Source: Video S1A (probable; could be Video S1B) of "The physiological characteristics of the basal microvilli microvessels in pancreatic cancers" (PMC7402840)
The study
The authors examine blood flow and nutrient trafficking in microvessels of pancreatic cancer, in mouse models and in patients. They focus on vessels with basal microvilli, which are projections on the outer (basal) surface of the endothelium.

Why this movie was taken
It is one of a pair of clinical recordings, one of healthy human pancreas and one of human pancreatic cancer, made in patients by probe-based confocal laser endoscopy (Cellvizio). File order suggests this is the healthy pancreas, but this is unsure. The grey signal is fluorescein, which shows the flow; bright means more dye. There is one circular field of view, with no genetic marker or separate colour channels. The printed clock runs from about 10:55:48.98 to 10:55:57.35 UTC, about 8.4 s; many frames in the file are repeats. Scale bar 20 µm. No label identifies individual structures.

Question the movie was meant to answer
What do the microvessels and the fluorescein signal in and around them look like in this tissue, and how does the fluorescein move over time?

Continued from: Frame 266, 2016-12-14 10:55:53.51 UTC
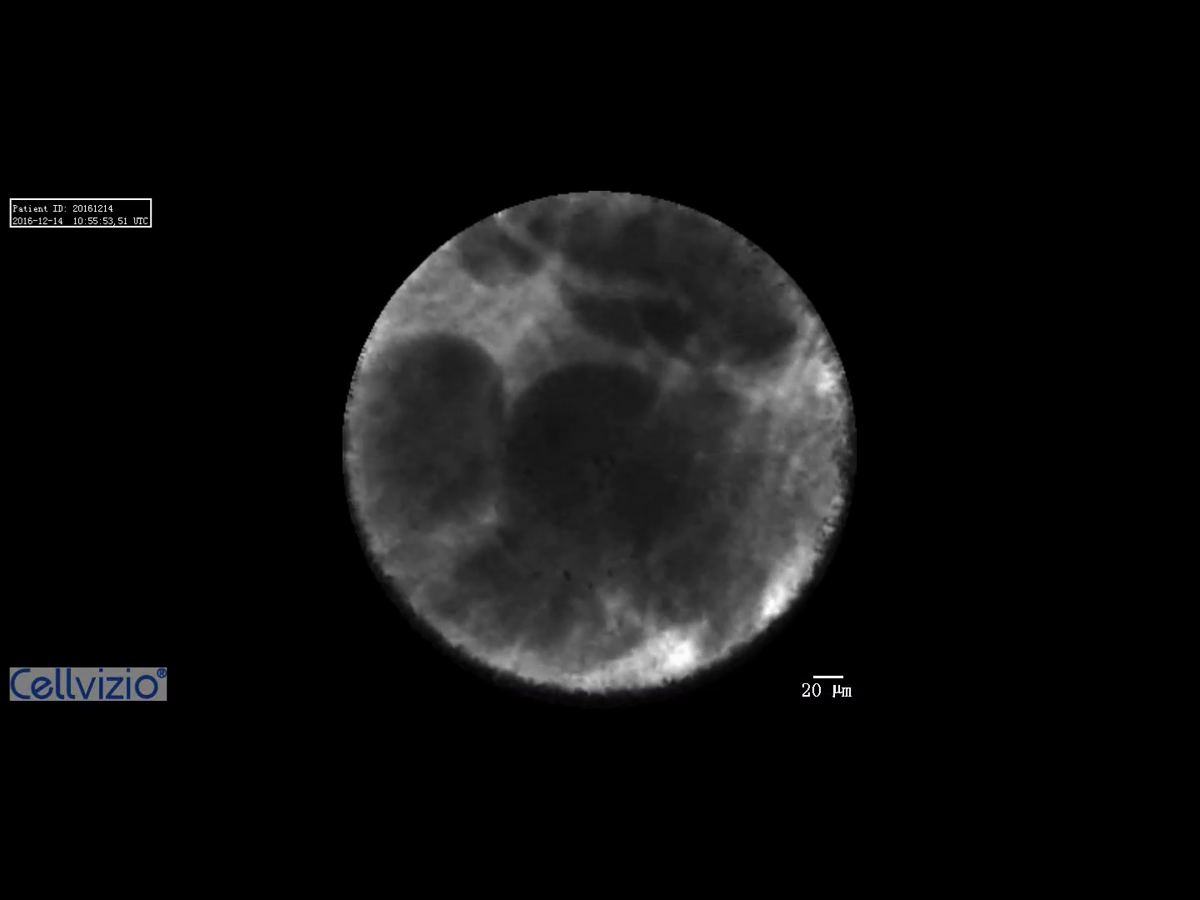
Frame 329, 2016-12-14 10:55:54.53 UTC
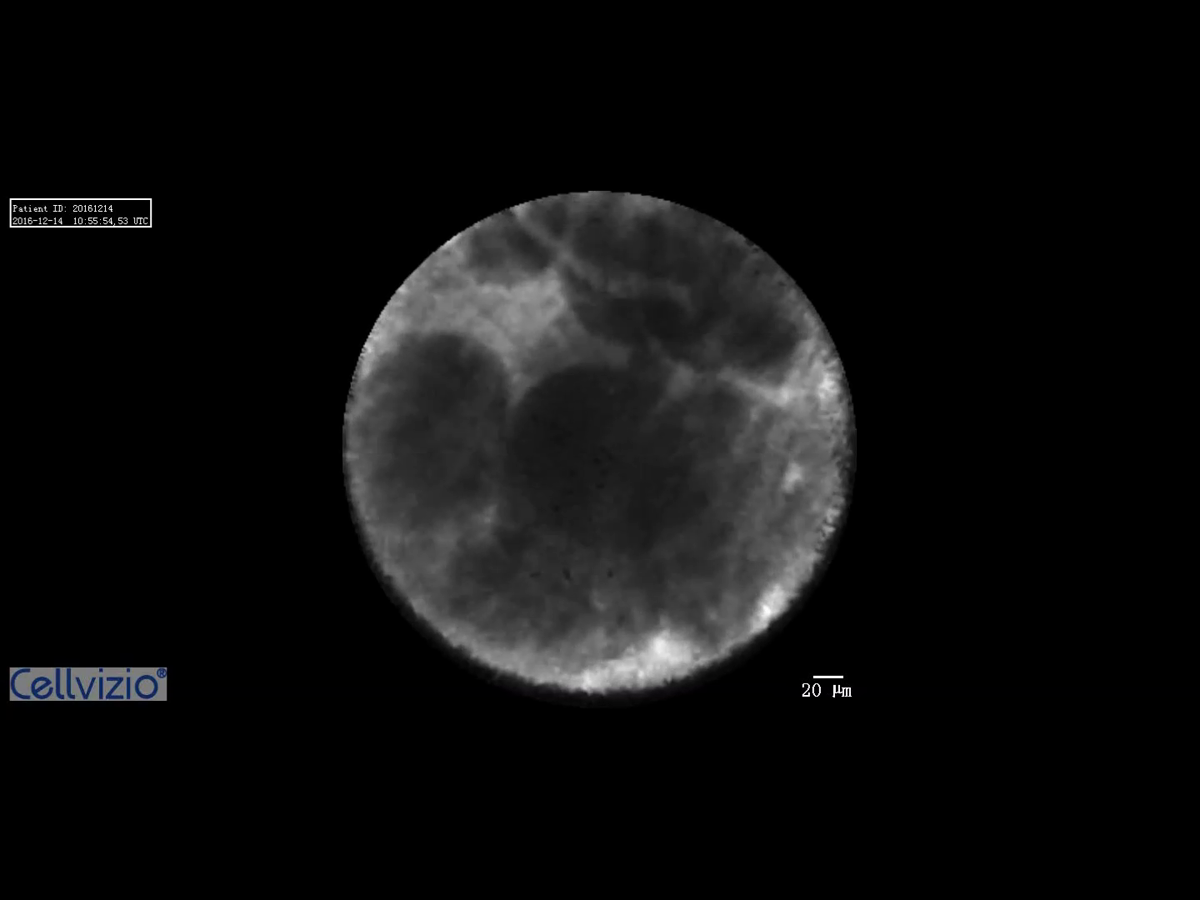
The pancreas stays almost parked under the probe for this second. The septal junction and the oval and large lobules keep their outlines to within several micrometres. The interstitium remains dye-filled and the lobules dye-poor, extending the earlier evidence that fluorescein distribution is near steady on this timescale.

A compact dye-rich spot, roughly 10–15 µm across, becomes distinct in the streaked band beside the large lobule by 53.85 s. It holds its place for about 0.7 s without spreading, unlike a passing blood cell or a growing leak. It is probably a small vessel cut across, or a dye-retaining cell or interstitial pocket, brought into focus by a slight depth change. Fine dye-bearing tufts at the large lobule's far edge fade meanwhile, fitting that shift.

Within the upper lobule, the cleft sharpens into a curved line about 10 µm wide, clearest around 54.0–54.4 s. It could be a capillary between acini or a thin septum; no grains travel along it, so flow remains unproven. The dye-rich patches at the field's edge fluctuate without an advancing front.

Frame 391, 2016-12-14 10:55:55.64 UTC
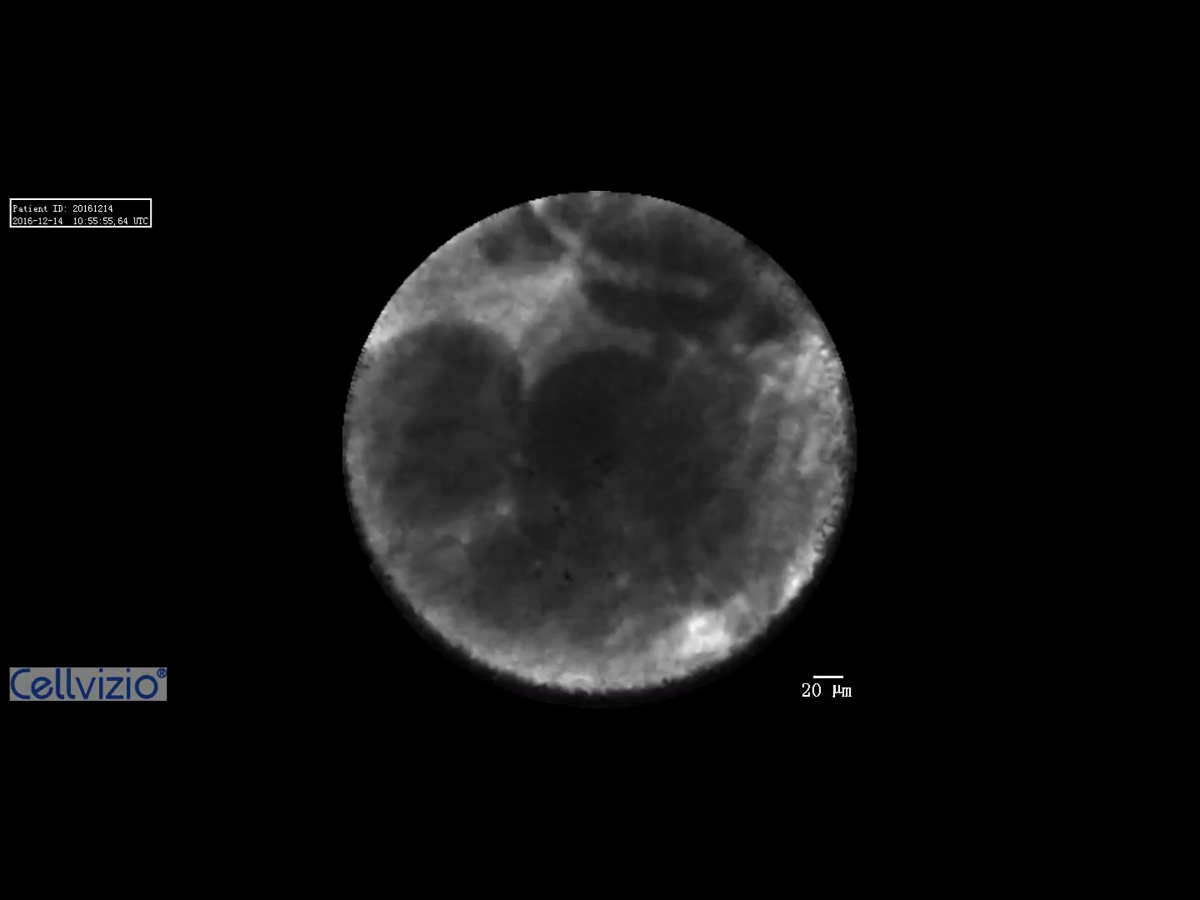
The pancreas stays nearly parked until about 55.0 s, then slides slowly one way and turns back at about 55.5 s, tilting again as it does. The late changes are therefore mechanical rather than changes in dye delivery. The oval lobule drifts roughly 13 µm by 55.47 s and has returned more than half of that by 55.64 s, while the septal junction drifts about 10 µm and barely returns, and a dye-rich patch beyond the large lobule moves nearer 15–25 µm overall. Such uneven motion means the soft tissue is being strained or entering a new plane, and the reversal suits breathing or heartbeat, though probe pressure remains possible.

The dye-rich spot in the streaked band travels with the tissue in both directions, so it is a fixed structure rather than a passing blood cell. By 55.64 s it gives way to a short streak, perhaps the same object cut obliquely, which would favour a small vessel or interstitial strand over a round cell, though tracking across the last step is uncertain.

The upper lobule's cleft straightens but keeps its dye, and the nearby septum breaks into patches. Lobules remain dye-poor and no dye front appears, so neither new leakage nor flow is shown.

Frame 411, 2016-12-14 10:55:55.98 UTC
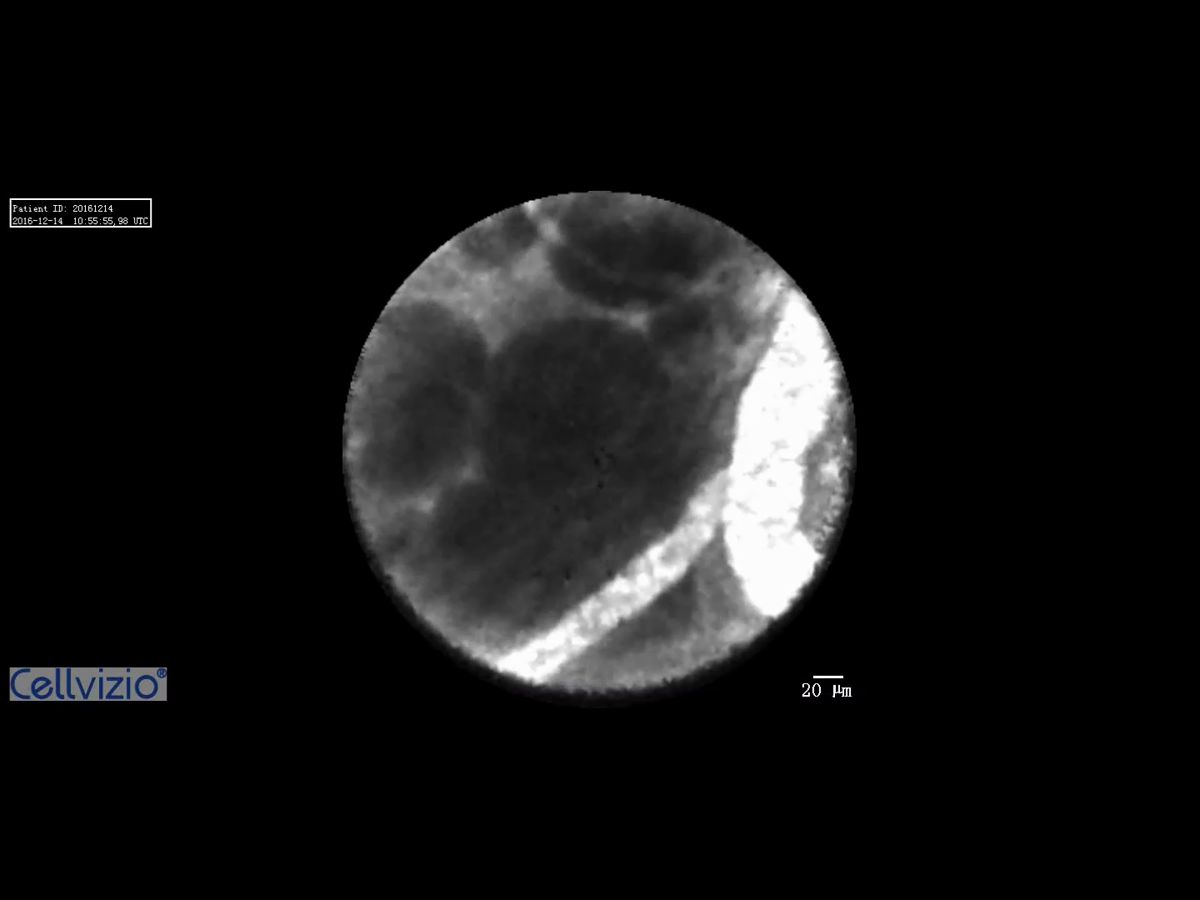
The pancreas swings back into a position that brings the trunk and its side vessel into view together. The septal junction moves about 20–30 µm, while the trunk fills along its visible length between 55.73 and 55.81 s without a dye front, so a changed plane explains this better than a new bolus. If this is the same trunk, it returns about 4.2 s after first appearing, which suits breathing better than heartbeat, though one repeat cannot prove a rhythm.

The dye patch beyond the large lobule proves to lie on the side vessel, now a continuous tube about 25 µm wide, so it was an out-of-focus segment rather than leaked dye. The two vessels touch, and by 55.98 s the dark seam of their first appearance has faded to a slight dip in signal. A true branch becomes more plausible, though glow from the intensely filled trunk could bridge two separate walls.

Both lumens far outshine the interstitium, suggesting that much fluorescein remains in plasma. The trunk's cross-streaks give way to near-uniform signal, then grains, while the side vessel turns grainy. Moving red cells fit, but saturation hides texture and no cell can be tracked.

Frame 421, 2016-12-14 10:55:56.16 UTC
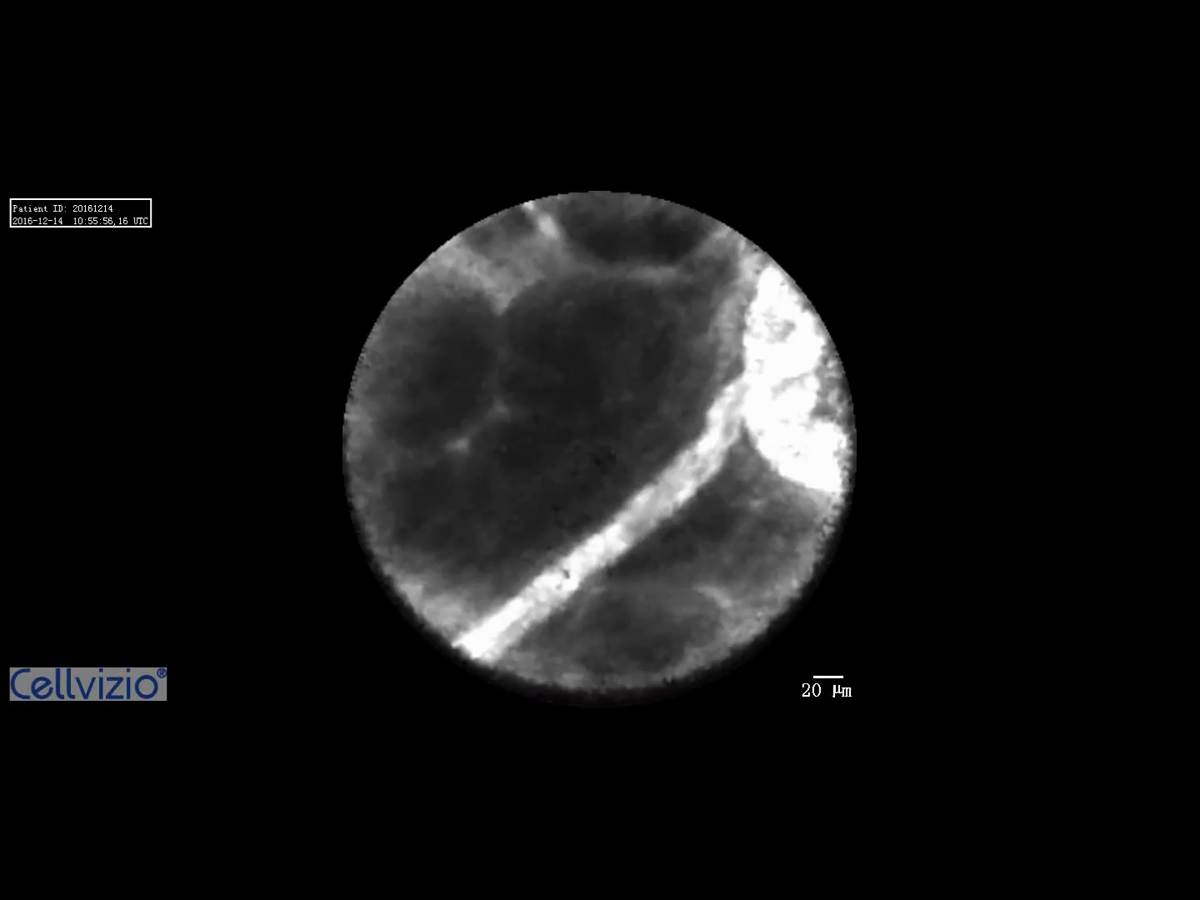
The pancreas slides again, accelerating within the interval, so most of this change is mechanical. The vessels' meeting point moves about 20 µm by 56.07 s, then roughly 40 µm by 56.16 s, while the septal junction moves only about 20 µm in the second step; the tissue is being sheared or tilted as it shifts.

Strong dye signal continues from the side vessel into the trunk in both views, with only a shallow dip between them, much as at 55.98 s. The near-loss of the seam therefore survives a change of position and shear, which makes a true branch more plausible than two vessels merely lying together, though overlap or saturation could hide two walls.

The side vessel's lumen changes from coarse mottling to finer, lengthwise streaks, while its width stays close to 23–26 µm, so there is no sign of constriction or dilation. Red cells spread along the flow, or shear of the image as the tissue speeds up, could give the streaks. Larger dye-poor patches in the trunk may be clustered red cells, but none can be tracked. A new dye-poor lobule enters beyond the side vessel, with no spreading leak.

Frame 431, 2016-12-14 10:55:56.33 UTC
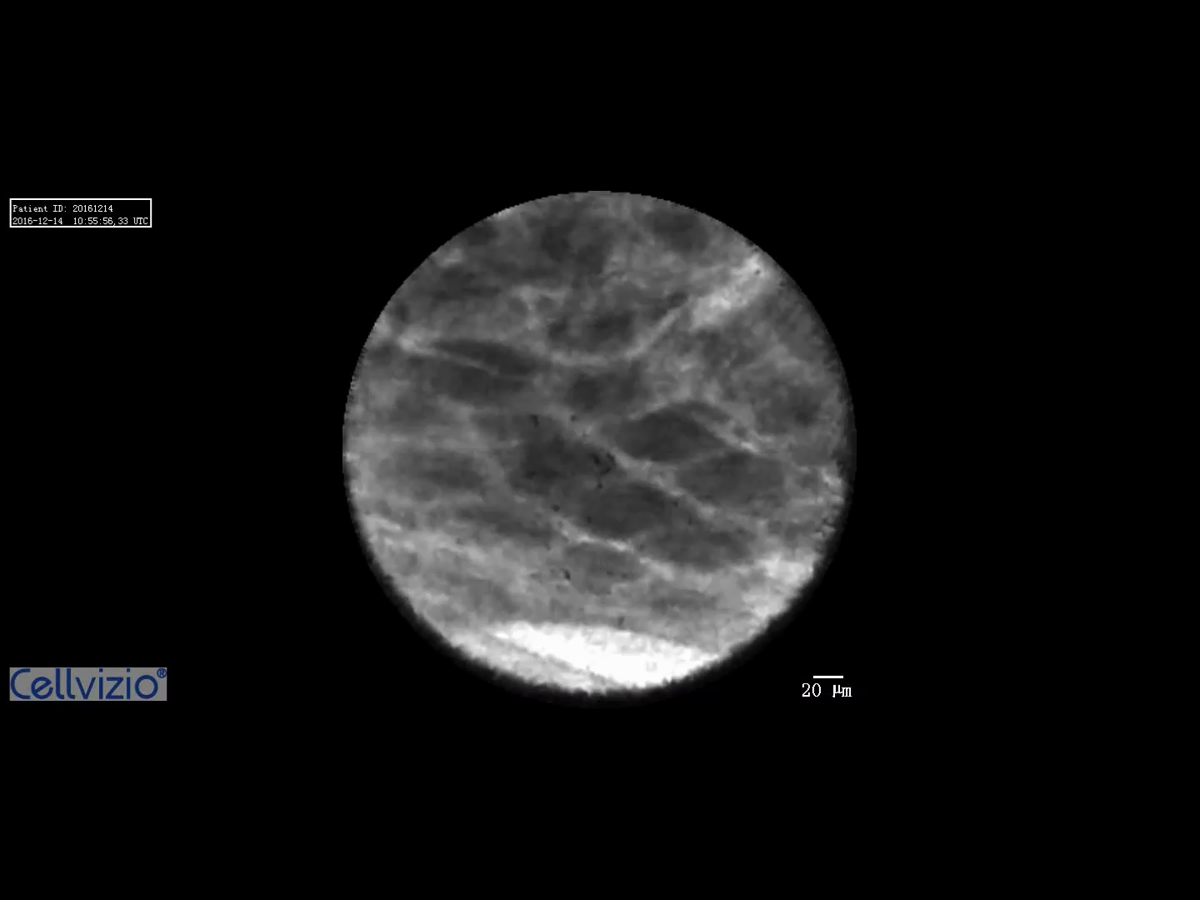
The pancreas is now moving so fast under the probe that a new patch of tissue replaces the old one within about 0.1 s, so none of this is a vascular response. At 56.24 s the trunk has left view, while a dye-rich vessel about 20–25 µm wide, probably the side vessel, crosses lobules now split by fine clefts. A strand under 10 µm wide arcs from its edge between lobules. It is a capillary candidate, although contact in one plane does not prove branching. The dark specks crossing the lumen belong to the probe and are not red cells.

By 56.33 s dye-poor bodies, many roughly 25–35 µm across and up to twice as long, sit in a mesh of dye-bearing strands. This favours acini served by interstitium and capillaries, though small fat cells remain possible; motion during scanning may exaggerate their flattened shape. The brighter surroundings probably reflect more interstitium in this plane, as leakage could not fill it so quickly. A different dye-rich band, perhaps another large vessel, enters at the field's edge.

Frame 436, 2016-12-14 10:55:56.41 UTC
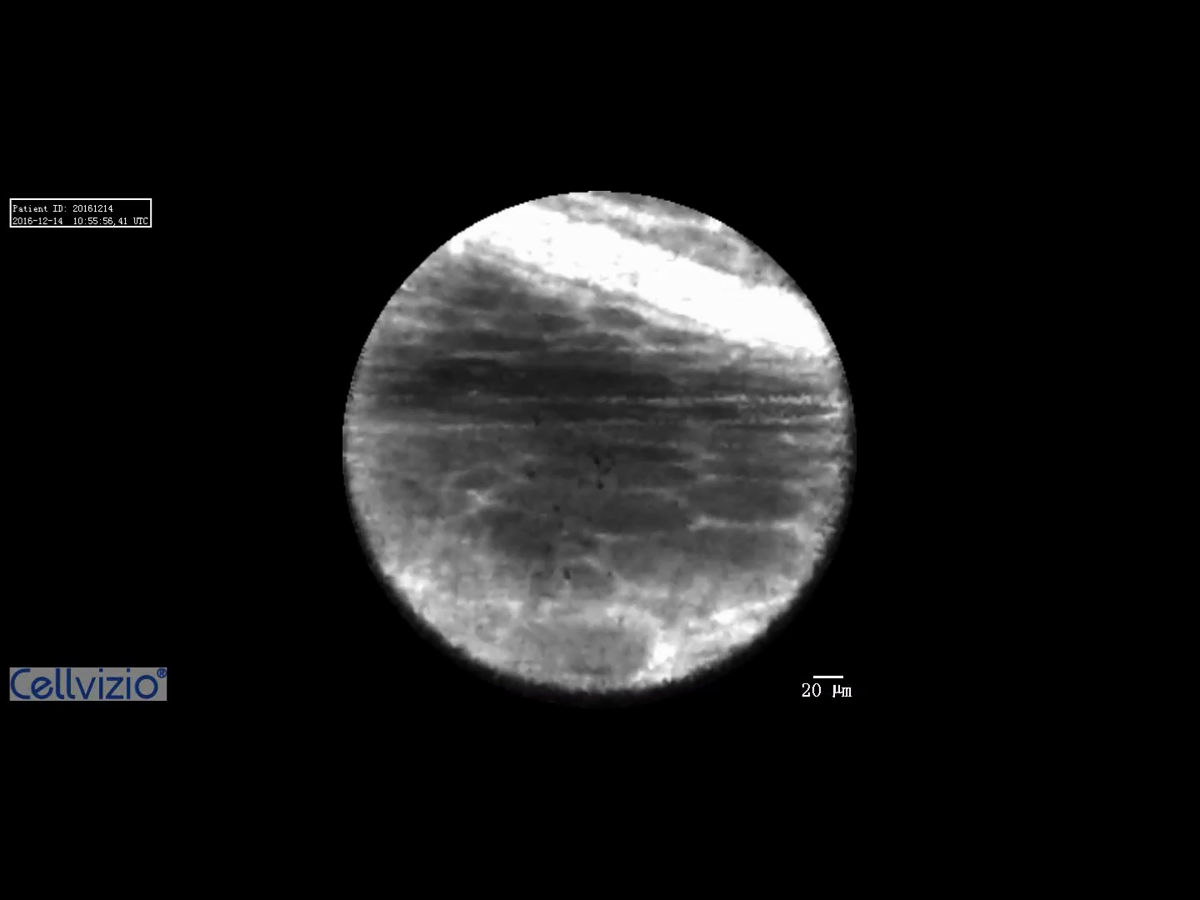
The pancreas is still racing under the probe, and a large blood vessel about 40–45 µm wide now crosses the field within 0.08 s, without the advancing dye front that filling would produce. It could be the dye-rich band that was entering at the opposite edge, which would require roughly 250 µm of movement, or the trunk returning. Its width does not settle this: lobules beside it are flattened across the same axis by motion during the scan, so the vessel is probably wider than it looks, and no landmark links it to the trunk.

Its fluorescein far outshines the adjacent tissue, again suggesting that much dye remains in plasma. The lumen is nearly saturated, so any red cells are hidden and flow cannot be judged. A thin dye-bearing strand follows its near wall, perhaps a small companion vessel or perivascular interstitium.

Beside the vessel, acini or fat cells appear drawn into flat streaks with a jagged edge, because tissue moved during the line scan; they are not collagen fibres. Farther away, dye-poor bodies keep clearer outlines within dye-filled interstitium, with no sign of new leakage.

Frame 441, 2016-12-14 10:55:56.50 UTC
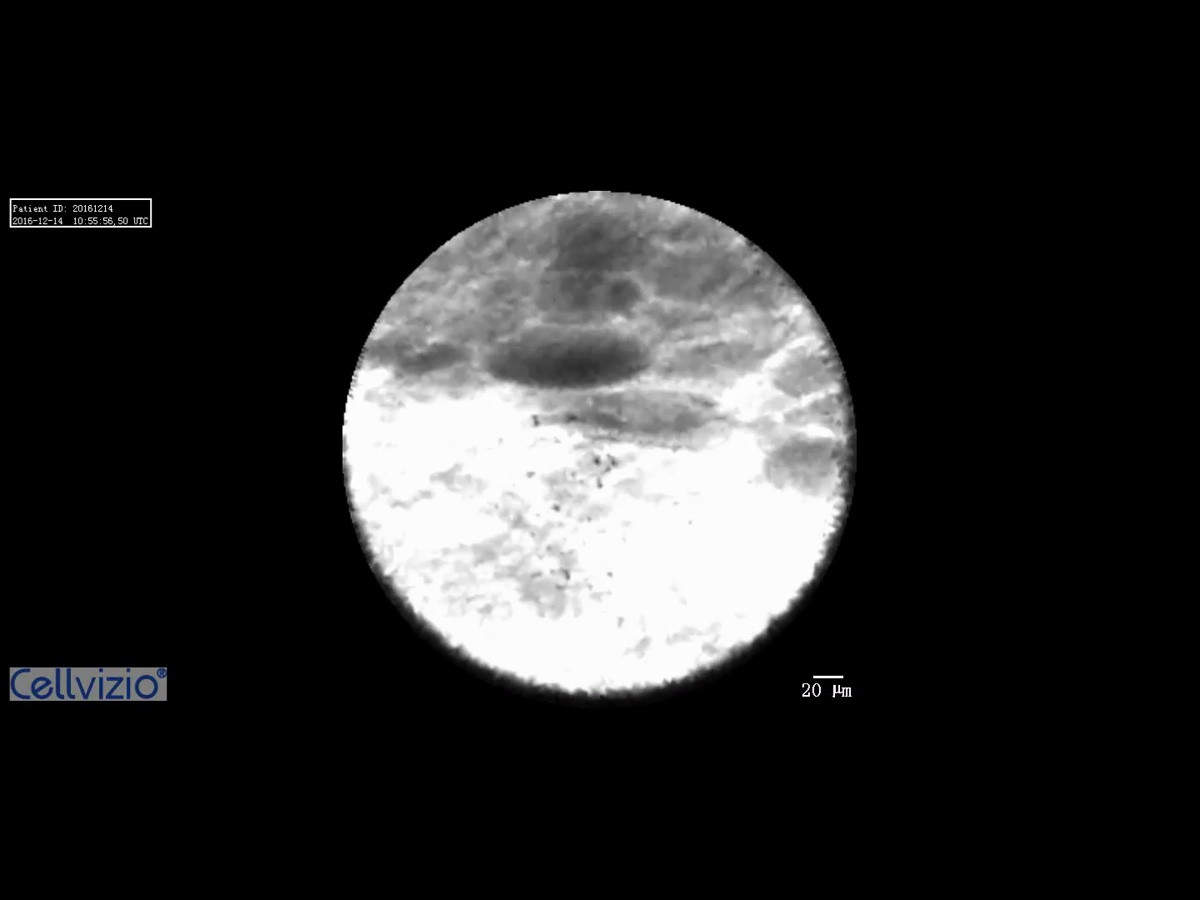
The pancreas is still being swept under the probe, and within 0.09 s an intensely dye-rich region over 150 µm across fills more than half the view. Neither flow nor leakage could fill it that fast without a graded front, so new tissue or a new plane has arrived. It is far wider than the trunk. It could be a larger vein, or dye pooled in loose interlobular connective tissue. Motion during the scan probably did not widen it, because lobules in the same view are flattened along that axis.

I lean slightly toward pooled dye: no continuous wall bounds it, and its signal runs on into clefts between the lobules at one side. Grey mottling inside could be stroma or clustered red cells, but saturation hides the difference, so flow cannot be judged.

Along its border lie dye-poor bodies, two of them about 100–115 µm long and 30–40 µm wide. They are probably acinar groups flattened by scan motion, though fat remains possible. The paler one may have dye-rich tissue above or below it.

